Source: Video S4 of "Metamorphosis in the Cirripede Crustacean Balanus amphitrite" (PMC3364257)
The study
The authors follow individual laboratory-reared larvae (cyprids) of the acorn barnacle Balanus amphitrite after permanent attachment to a surface, to describe and time the visible changes between settled larva and juvenile. They divide the process, for description, into six phases.

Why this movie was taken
It covers phases 3 to 5 in one specimen seen in dorsal view; a companion movie gives a lateral view. The body is already raised from the substratum when the sequence starts. The animal is from a laboratory culture, with no treatment, stain or fluorescent marker described. It sits in a Petri dish of filtered seawater at room temperature, filmed by light microscopy with a digital camera on an inverted microscope; colours and brightness are not labels. Single panel, after the title card. The footage was edited, and many stored frames are repeats. Frame interval, playback speed, elapsed time and scale bar are not stated.

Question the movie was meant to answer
What movements and changes in body shape, outer covering and surface structures can be seen during these phases, and in what sequence?

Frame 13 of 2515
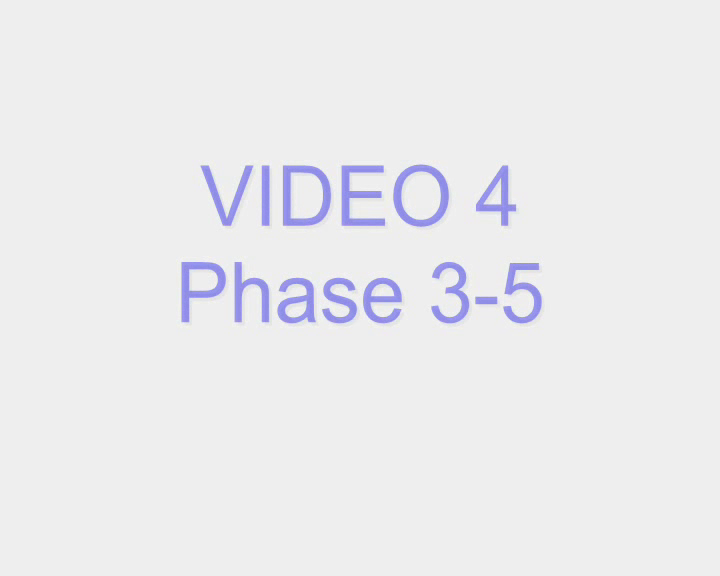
The system is a settled cyprid of *Balanus amphitrite* turning into a sessile juvenile. The cyprid is a non-feeding larva inside a bivalved carapace, with antennules for exploring surfaces, six pairs of swimming thoracic limbs, a nauplius eye and paired compound eyes. It lives on stored reserves and fixes itself head-down with cement secreted through the antennules, so once attached it must rebuild itself in place.

From other work on barnacles, the epidermis separates from the cyprid cuticle, larval muscles degenerate while juvenile ones form, and the thorax rotates within the mantle cavity. The raised body then escapes the old cuticle, and the exposed mantle begins forming the shell wall and a basis against the substratum. Muscle contractions and shifting body fluid probably drive the shape changes and shedding, while epidermal secretion builds the new covering.

The movie follows one untreated animal from above to establish the order of movements, cuticle loss and surface remodelling. Without a time scale, it can give sequence but not rates.

This frame is only the title card for phases 3–5, so it shows nothing of the animal's state. The background says the body is already raised when filming starts; whether the carapace is still attached must wait for the first image.

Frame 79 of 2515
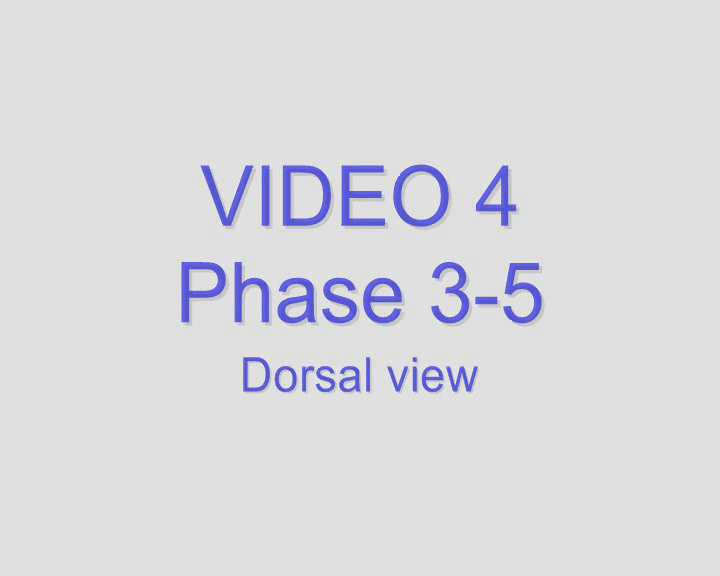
The animal is still out of sight, so this interval says nothing about its metamorphosis; the title card has only added "Dorsal view" and begun to fade.

That orientation decides which biology the movie can report. Seen from its back, the animal should present the dorsal midline where the two halves of the carapace join, with paired structures such as the compound eyes on either side. Left-right symmetry, widening of the body outline and separation of the old cuticle from the new surface should therefore be readable. Raising or lowering of the body relative to the substratum will be foreshortened, so an apparent shortening or rounding could be tilting rather than true contraction; the lateral companion movie is the better test of that.

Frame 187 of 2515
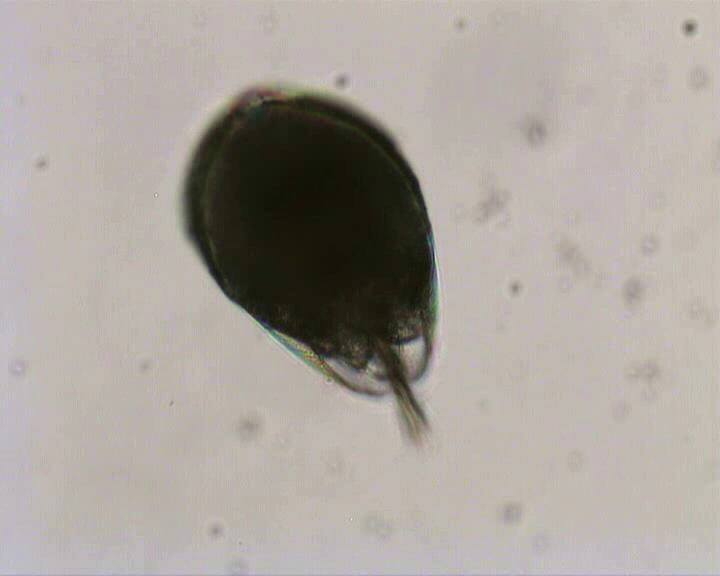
The animal is now in phase 3, raised but still enclosed in its larval carapace, which answers the question left open earlier. The thin carapace is clearest at the narrow, probably posterior end, where it stands clear of the dark body and leaves transparent pockets. A smaller clear pocket also lifts it from the tissue at the front margin. These gaps fit apolysis, the epidermis withdrawing from the old cuticle before a moult. However, the rear ones could partly be mantle cavity, since the cyprid's rear end is normally less filled with tissue.

A bristly bundle sticks out through the rear end, probably the setae of the swimming limbs with the caudal appendages. Whether these still hold living tissue or are already empty cuticle cannot be told here.

Dense tissue and stored reserves probably block the transmitted light, so I was too hopeful about reading the midline and compound eyes: neither is distinct. The authors' card lists body contractions for this phase, but one view of the animal cannot yet show them.

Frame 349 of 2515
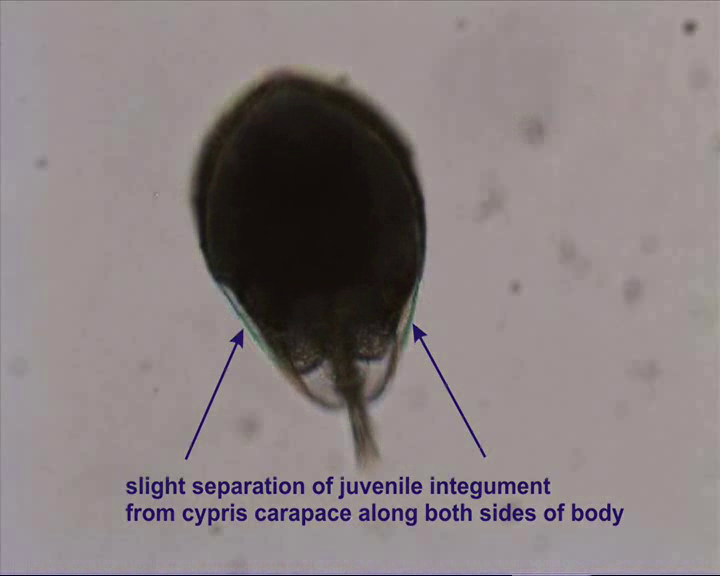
The juvenile is loosening itself inside the larval carapace while still moving as a whole body. Its rear end and protruding bristles swing sideways, turning the long axis by about 20°, while particles in the background stay put, so the animal itself has moved. The swing probably comes from muscle pulling on the body around its attachment, though one change of posture does not establish a repeated contraction.

At the front, the small clear pocket widens briefly and then shuts during the same swing, bringing tissue back against the carapace. A gap that closes so readily suggests the two coverings are already loose there, with contraction, fluid or tilt deciding whether space shows.

After the swing, narrow clear slits line both rear flanks, running from the widest part of the body toward the tail. The authors identify these as juvenile integument parting from cypris carapace, which strengthens the apolysis reading for the flanks; the pockets at the tail tip could still be mantle cavity. Some slit was already visible earlier, so rolling or tilting may have exposed it rather than widened it. Once labelled, the animal is shown as a held image, so its stillness is not evidence of rest.

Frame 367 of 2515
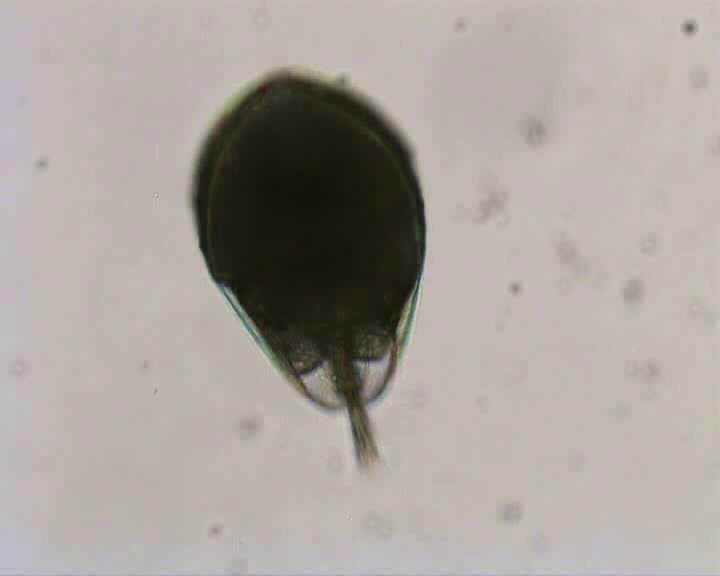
The juvenile has not visibly advanced. Its posture, the flank slits and the bristly bundle match the previous view once the label is gone, and the front pocket that had shut is still closed, so separation of integument from carapace shows only along the rear half of the body. The brightening comes from an editing fade, not from tissue clearing, and a held image or cut means the match cannot show that the muscles are resting.

The brighter view does show the tail end better. On each side of the bundle's base, a grainy, rounded lobe of tissue ends short of the carapace, leaving clear space behind it. These lobes are probably the rear margins of the body or mantle, whose epidermis has drawn back from the old cuticle, but they could equally be the normal edge of tissue around the mantle cavity. If they are withdrawing, later contractions should carry them forward while the carapace tip stays put.

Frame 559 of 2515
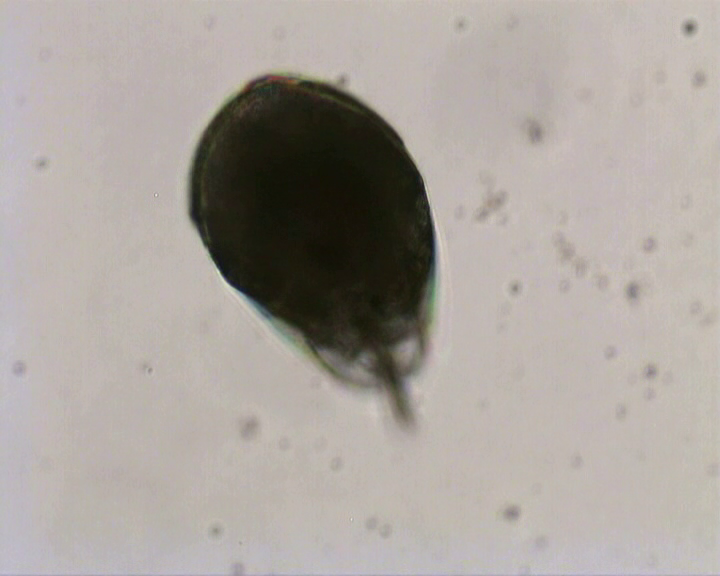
The metamorphosing cyprid is now swinging as a unit about its fixed front end. Its long axis turns by about 18° to one side, then comes partway back, while the front moves much less than the tail, as expected if the cemented antennules act as the pivot. The authors' caption calls these vigorous pendular movements, and together with the earlier swing they make repeated activity more convincing. Muscles near the attachment probably pull the raised body from side to side.

On the return, the body with its bristles looks about 7% shorter, and the protruding bristles blur. Tilting out of the focal plane explains both more simply than contraction, though a focus change may contribute.

The carapace travels with the tissue, and the flank slits narrow or widen with posture, so no lasting gain in separation is evident. A thin clear sliver reopens at the front margin late in the swing, again showing that tissue and carapace can part and meet there. The rear lobes do not clearly draw away from the carapace tip, leaving their withdrawal untested. Such swings could help work the old cuticle loose, but nothing has been shed yet.

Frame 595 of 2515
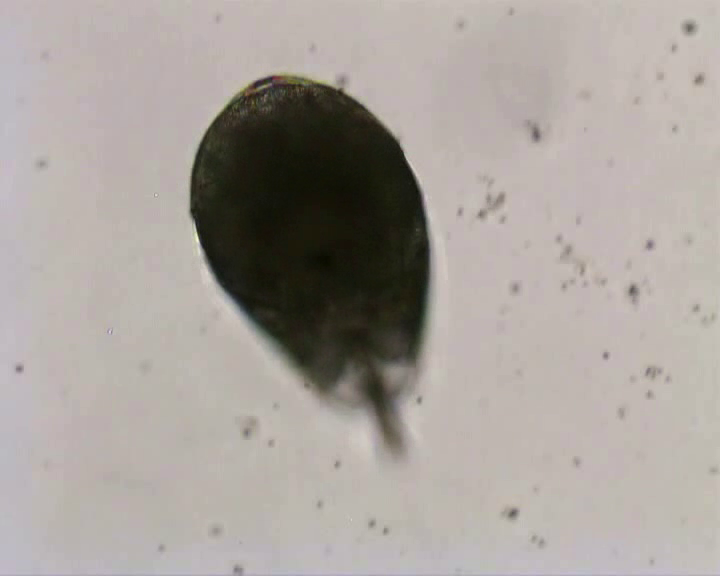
The animal finishes the same return swing about its fixed front end. As the scene fades, the tail and bristles keep moving in the direction they were already going and the long axis turns a further 12°, nearly back to where the swinging began, while the front moves much less. This completes one there-and-back pendulum stroke, consistent with muscle pulls against the cemented attachment, although muscle action itself is inferred.

When the view returns after the edit, the same animal still wears its carapace. The body looks about 5% longer, though no narrower at its widest, and the bristles reach farther from the pivot. Lowering of the tail toward the substratum would lengthen the body seen from above and fits the tilting suggested earlier; true stretching by shifting body fluid is possible but less supported. An unknown amount of time may be missing.

The focus now lies nearer the particles, so the fainter flank slits and softer carapace tip do not mean that old and new coverings have rejoined. The rear tissue still ends short of the tip, and neither progressive withdrawal nor shedding is shown.

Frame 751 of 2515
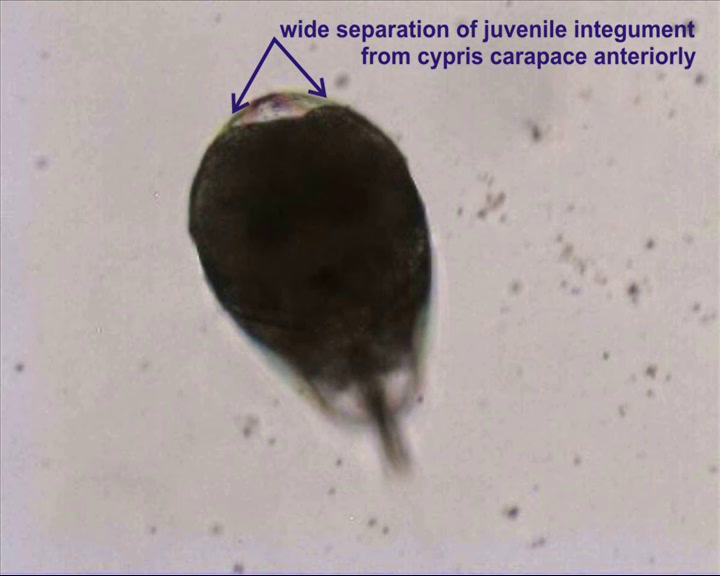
The juvenile is now pulling its front end away from the larval carapace. What began as a sliver at the front margin opens steadily into a broad clear pocket, deeper on one side, while the thin carapace keeps its arched outline across it. The authors label this as wide anterior separation of juvenile integument from carapace; it is broader than the small front pocket that opened and shut during the earlier swings.

The whole animal, carapace included, also shifts tailward by about 5% of its length, but its front tissue retreats farther than the carapace, and the rear pocket does not close. That fits the juvenile contracting lengthwise inside a fairly stiff old cuticle better than simply sliding backward. Muscle shortening with fluid entering the gap is probable; tilting could exaggerate the pocket. The opening appears in one movement, and tissue has parted and met here before, so it probably reveals cuticle already loosened by apolysis.

The carapace remains on, and the unchanged posture after labelling is a held image, so it cannot show whether the pocket persists or closes on relaxation.

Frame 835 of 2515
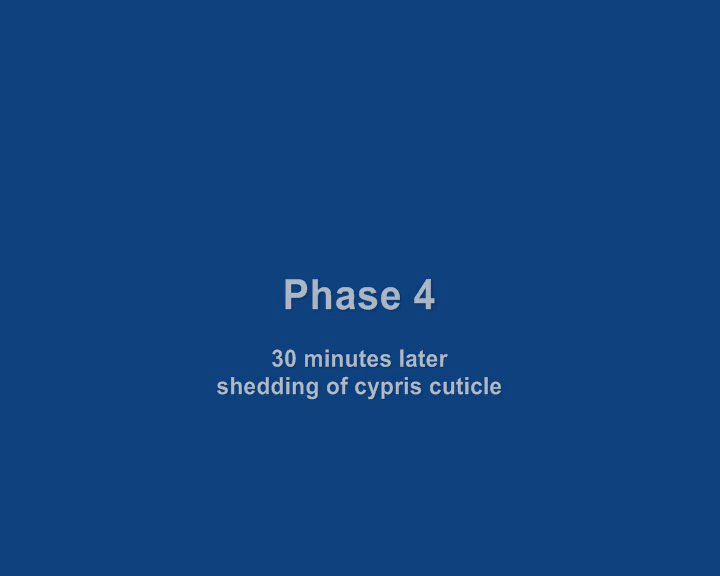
The animal is out of sight, so the movie shows no further change. The authors' card moves it to phase 4, "30 minutes later", with shedding of the cypris cuticle. That gives a first time mark and softens my opening remark that only sequence could be read, although the card does not say whether the half hour runs from the last view or from an earlier point in phase 3.

Shedding is ecdysis, the step after apolysis: the new integument is already free of the old cuticle and the body has to get out of it. Half an hour seems short for building a new covering, so the juvenile integument was probably largely formed beneath the carapace during phase 3, with contractions and body fluid now supplying the force. When the animal returns, the test is whether the front pocket has persisted, which end of the carapace comes free first, and whether the bristly bundle leaves with it as empty limb cuticle.

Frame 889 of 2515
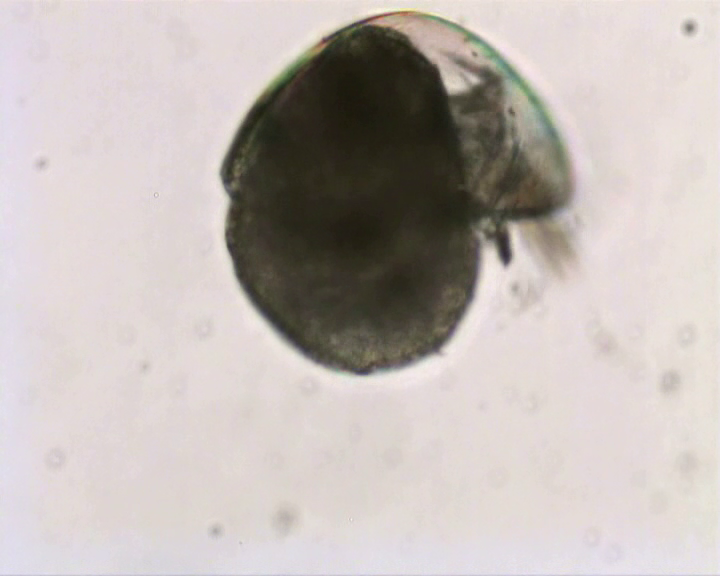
The juvenile is part-way through ecdysis. About half of its broad, rounded body already lies bare, with a grainy margin, and a notch in one flank marks where the remaining carapace ends. That emergence happened during the unfilmed interval, so which end came free first cannot be read.

At first the carapace lies over the body with only a narrow clear strip showing along one edge, and branched, glassy cuticle with a small dark rod projects from the body beside it. Then the body rocks abruptly and the carapace comes into profile as a clear dome, the bristles swinging round with it while the bare margin keeps its shape. Probably most of this dome was already empty, and tilting has brought it into view, although movement of the juvenile inside could have enlarged it.

Pale folded material inside the dome runs toward the bristles and travels with the carapace. This favours empty thoracic and limb cuticle leaving with it; in the companion lateral movie the authors label the same material thoracopods. There they also label branched cuticle and dark bodies at this place as antennular cuticle and compound eyes, so the branches and rod here are probably those remains. The carapace is not yet off.

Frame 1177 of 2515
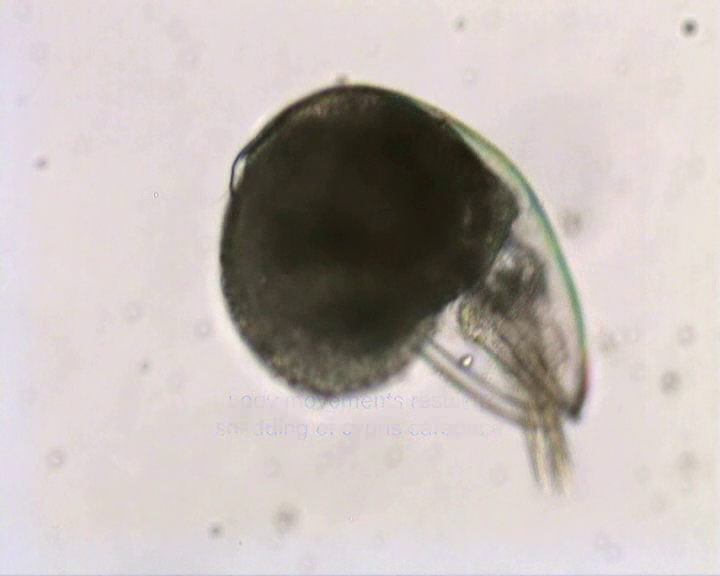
The juvenile is now using whole-body movement to work out of the carapace. After little change, perhaps partly a held image, its upper body rolls toward the limb side while the basal end shifts less. The carapace and bristles turn with it, and the body looks rounder, which tilt or contraction could explain.

The labels answer which end emerged first: the bare half is the attached basal end, so the carapace was shed from the attachment upward and now caps the apical end, where the mantle aperture lies. That aperture will later let the feeding limbs out. It would also be the natural exit for the old limb lining, and the folded material does lie against this face and run into the bristles, supporting empty thoracic cuticle.

The turn reveals paired thin lines from body to carapace tip, probably the valve edges, while the opposite edge stands off as a small clear loop. The dark rod is lost from view, probably hidden by the rotation. The authors' caption credits body movements with shedding, but the carapace is still on.

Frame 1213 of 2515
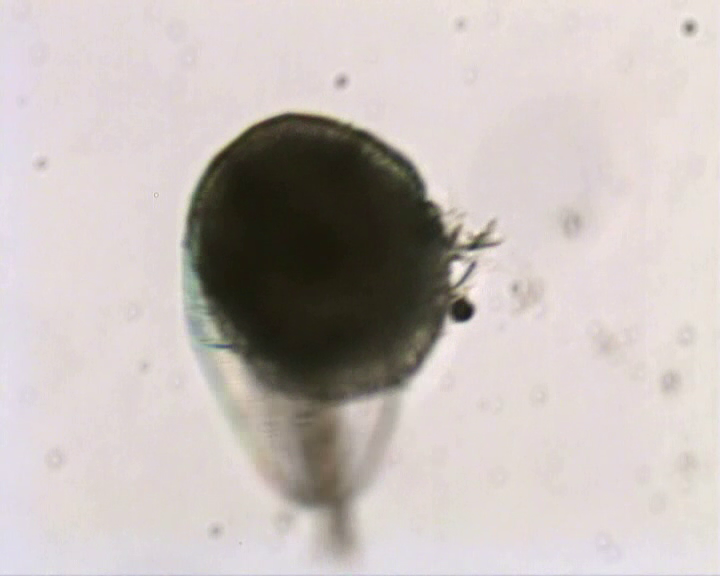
The juvenile keeps twisting on its fixed base, levering the old carapace around without yet losing it. A rapid roll swings the carapace cap and its bristles to a new side; after smaller shifts, a second swing carries them farther, blurring them through speed or by tilting the apical end out of focus. The valves now curve down either side of the bristle bundle, supporting my reading of the paired lines as valve edges.

The roll uncovers again the branched, partly clear cuticle seen at the start of this phase. Beside it the dark rod turns into a round ball as the view changes, so the two are one object. Both move much less than the carapace sweeping past, so they hang outside the cap rather than being carried in it. In the companion lateral movie the authors label such pieces antennular cuticle and compound eyes, lying free of the juvenile. This animal is therefore probably casting its larval eyes with the antennule cuticle, though only one pigmented ball is clear here.

Short fine hairs project from the bare basal margin, probably setae of the new juvenile integument, which fits a covering formed before ecdysis.

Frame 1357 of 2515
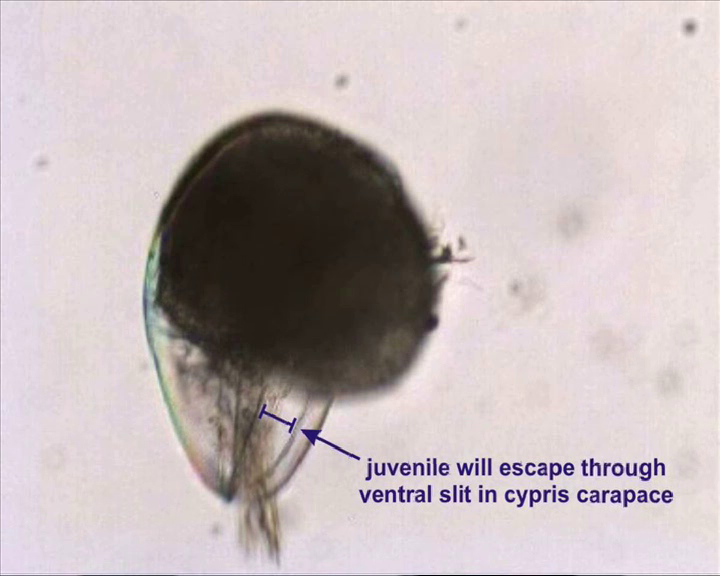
The juvenile is turning the gape of its old carapace into view as it keeps rolling on its base. The swing already under way comes to a stop and the carapace cap sharpens at an angle, with its two valve edges parted and limb bristles emerging between them. A smaller turn follows, then a held image. The authors label the gap as the ventral slit through which the juvenile will escape, confirming the valve-edge reading. Cyprid valves normally gape ventrally to let the limbs out, so this exit probably needs no tearing. The changing view, rather than widening, could explain how clearly the slit now shows.

A sharp edge separates the juvenile from tangled, translucent material running to the bristles, strengthening the case for empty thoracic cuticle being left behind.

The dark ball slips behind the rim as the body rolls and reappears with the smaller turn, while the finest tips of the branched cuticle stay in view beside it. The remains therefore still cling near the ventral side of the base; the rolling hides and shows them rather than shedding them. The carapace is still on.

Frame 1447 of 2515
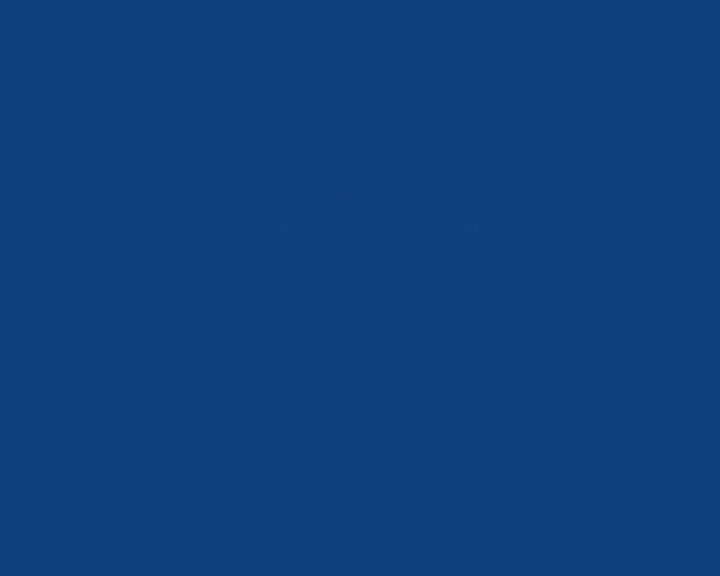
The juvenile is out of sight again, and its final escape from the carapace has not been shown. The last view before the cut is a still image with the cap on, so it cannot show what the body was doing, and the authors' card then names phase 5, "Early juvenile", "30 minutes later". The last exit through the ventral slit therefore probably happened off camera, within roughly half an hour if that time runs from the last view.

The new name implies a change of task, from getting out of the old cuticle to shaping a sessile body. A freshly moulted integument is normally soft, so muscle and body fluid could now spread the base against the substratum and reshape the wall before it stiffens. Mineral comes later: other work on this species found no calcium carbonate in the exoskeleton up to 3 hours after metamorphosis but calcite by 2 days (PMC7540746).

When the animal returns, the tests are whether the carapace and limb bristles are gone together, whether the antennule-like remains and dark ball persist, and whether an aperture now shows at the apical end.

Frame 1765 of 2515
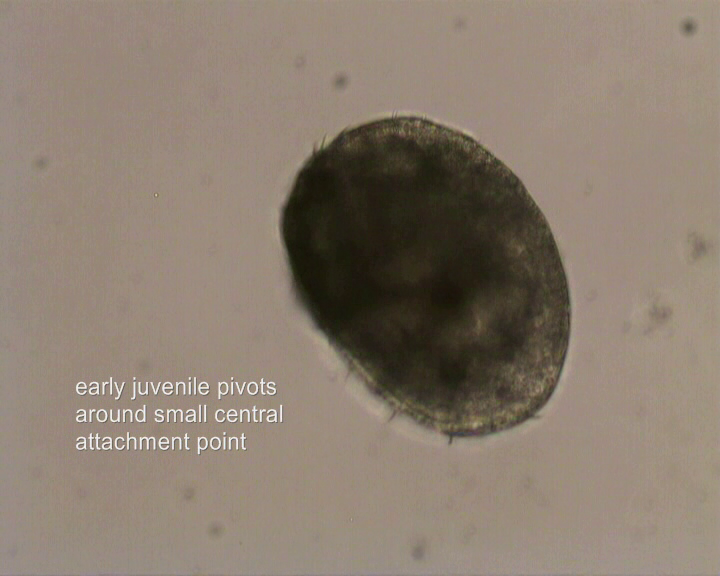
The early juvenile is out of its carapace and now rocks as a whole from side to side on a narrow foothold. Carapace and limb bristles are gone together, though their loss was not filmed, leaving an oval body with a grainy, translucent rim. The animal first appears tilted, one flank dark and without its rim, and then rights itself while its long axis turns by more than 20°. The fine marginal hairs I took for juvenile setae are labelled hirsute setae by the authors; they are probably sensory.

The authors mark attachment in the centre only, so the broad spreading of the base I suggested has not yet happened. After a held image, the body tilts the opposite way: its axis turns about another 20° and the other flank loses its clear rim, while its middle shifts only a little and background particles hold still. Two opposite tilts fit muscles pulling against cement at a central pivot. Pale patches inside also shift, perhaps from tissue or fluid movement, though tilt could do this.

The antennule-like remains and outer dark ball are not visible, perhaps shed or hidden beneath. The dense body still obscures any aperture.

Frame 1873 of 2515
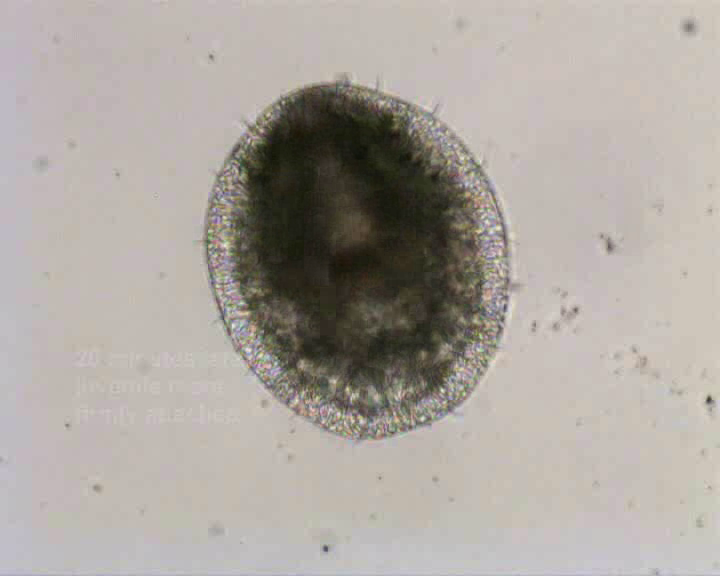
The early juvenile first rocks back level on its central pivot, then seems to settle flatter onto the substratum. As it rights itself, the hidden flank regains its clear rim and short setae ring the margin, so tilt, not tissue change, had hidden that rim. Muscles pulling against the central cement are the probable drive.

After the cut, the authors' caption, just fading in, appears to read "20 minutes later, juvenile more firmly attached". The body is slightly larger in outline, with a much broader, grainy translucent border around dense tissue. That fits a thin basal margin spreading outward, perhaps by body fluid pressing soft integument against the surface, with new cement strengthening the hold. Brighter light and focus nearer the substratum exaggerate the border, and firmness itself cannot be judged from one view.

The animal and nearby particles have shifted together, so it has not moved house. A pale central patch beside a dark spot could be thinner tissue near the aperture and an eye, but neither is resolved.

